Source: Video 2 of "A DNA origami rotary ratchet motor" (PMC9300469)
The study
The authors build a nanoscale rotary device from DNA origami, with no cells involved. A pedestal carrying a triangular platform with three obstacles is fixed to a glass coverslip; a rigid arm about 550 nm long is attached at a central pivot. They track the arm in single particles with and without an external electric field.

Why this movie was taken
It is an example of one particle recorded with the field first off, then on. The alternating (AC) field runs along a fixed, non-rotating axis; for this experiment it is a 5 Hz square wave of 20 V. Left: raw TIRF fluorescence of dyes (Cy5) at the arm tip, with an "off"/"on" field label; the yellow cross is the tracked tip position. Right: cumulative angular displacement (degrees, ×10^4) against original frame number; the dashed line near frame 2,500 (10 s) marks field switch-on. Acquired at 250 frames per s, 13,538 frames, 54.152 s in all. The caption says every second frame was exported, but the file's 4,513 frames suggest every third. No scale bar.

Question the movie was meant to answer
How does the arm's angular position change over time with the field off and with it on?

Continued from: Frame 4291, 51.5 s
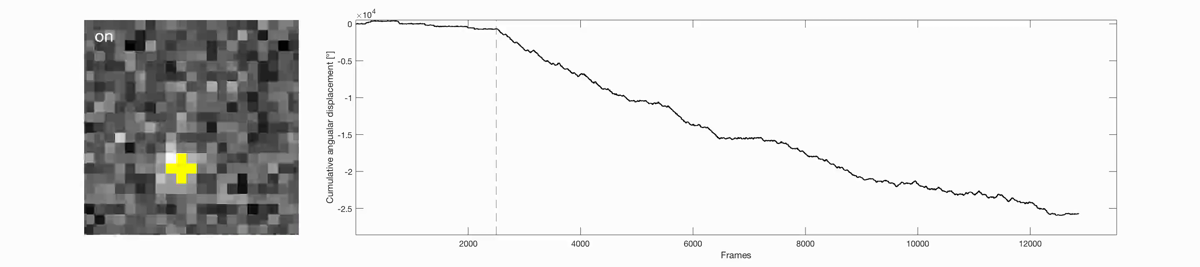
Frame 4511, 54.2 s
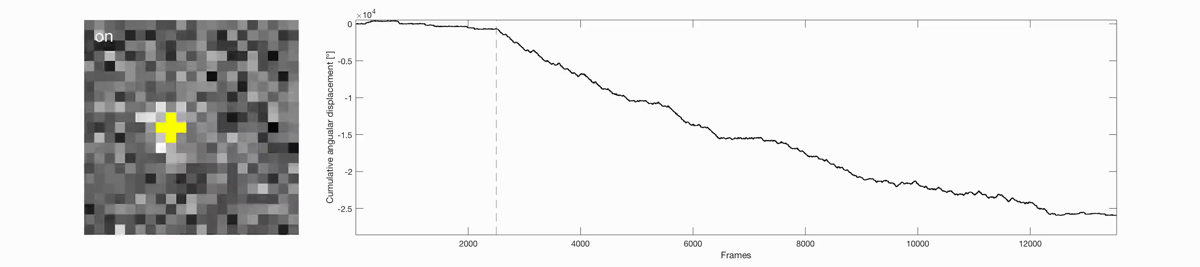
The arm makes almost no net progress, so the recording ends in its longest stall, about 4.7 s since 49.5 s. The cumulative angle rises by about 200° near 51.7 s, returns, and settles near -25,850°, leaving the total at about 70 turns since switch-on. The tip crosses the pivot near 51.6 s and comes back by 51.9 s. It then stays in its broad favoured sector until 53.3 s, crosses by 53.4 s and remains there to the end.

These are slow hops between two opposite sectors, with no 5 Hz rhythm and no preferred sense, as before switch-on. Rigid sticking is unlikely. From about 50 s, 40 s after switch-on, the arm behaves as if undriven although the label still reads on; the field may have ended or stopped reaching it, but the movie cannot confirm this.

Over the whole record, the arm wandered about two turns in 10 s without a field, then made about 70 turns counterclockwise in the 40 s of field-locked motion, averaging 1.75 turns per second, or about a third of a turn per cycle. An axis-fixed field thus biases the arm's crossings in one direction, in noisy bursts. One particle cannot show whether the slowing after 36 s is typical.

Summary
This is a cell-free machine made of folded DNA. A rigid arm swivels on a pedestal whose platform carries three obstacles, and Cy5 at its tip reports its angle. Without a field, thermal kicks moved the arm in both senses, mostly within one broad sector with visits to the opposite side, leaving it about two turns negative by 10 s. This suggests two main energy wells; a similar rotor has two preferred orientations half a turn apart [PMC11066961]. After the field came on, the negatively charged arm flipped across the pivot at the field's own 5 Hz and made about 70 net turns, counterclockwise as viewed. The alternating field has no rotational sense, so the machine's uneven energy landscape, combined with its orientation to the field, probably rectifies the motion.

Progress was noisy. Bursts reached 4 turns per second or slightly more, at least 0.8 turn per field cycle, separated by stalls at about 19.5–21.7 and 26–29 s. From 36 to 50 s the arm averaged about one turn per second, with backward runs partly undoing its advance. Through all this the 5 Hz rocking continued. It vanished at about 50 s, and in the last 4 s the arm behaved as if undriven.

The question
With the field off, the arm's angle wandered by about two turns in 10 s, with steps both ways. With it on, the angle fell from about -700° to -25,850°, almost all of it by 49.5 s, averaging about 1.75 turns per second, or a third of a turn per cycle. The movie answers this clearly for this particle. The abrupt bend at 10 s shows the switch, the 29.5 s frame shows fast turning and a stall, and the 40.5, 43.7 and 54.2 s frames show the slower, interrupted phase and the final plateau.

It shows the causal role of the field only partly: no switch-off is labelled, and the weak late signal makes small steps uncertain. It does not show what sets the direction.

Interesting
1. The arm rocks without advancing. During the 26–29 s stall the tip swings over about 100°, partly at 5 Hz, and during the slow phase after 36 s it flips across the pivot while gaining little. Probably the field still throws the arm, but it often returns the way it came. I am fairly sure of the rocking but not of why crossings fail. Aligning every tip position to recorded field polarity would show which crossings succeed.

2. The drive disappears before the label does. From about 50 s the arm hops slowly between two opposite sectors without the 5 Hz rhythm, as before switch-on. The field may have ended 40 s after it began, or lost its hold on the arm. The change is clear, its cause is not; the recorded voltage, or other particles in the same field of view, would decide. Separately, turning slows while still driven: about 41 turns from 10 to 26 s, but only about 14 from 36 to 50 s. Light damage, a slight shift of the platform or chance could explain this.

3. Cy5 fades, with marked losses near 29 and 33 s and no sustained recovery, so bleaching is the likeliest cause. The tip is also somewhat brighter on one side of the pivot at all times, even with the field off, which may reflect a tilted arm in the thin TIRF layer or uneven illumination. Comparing this pattern across particles with different orientations would separate the two.

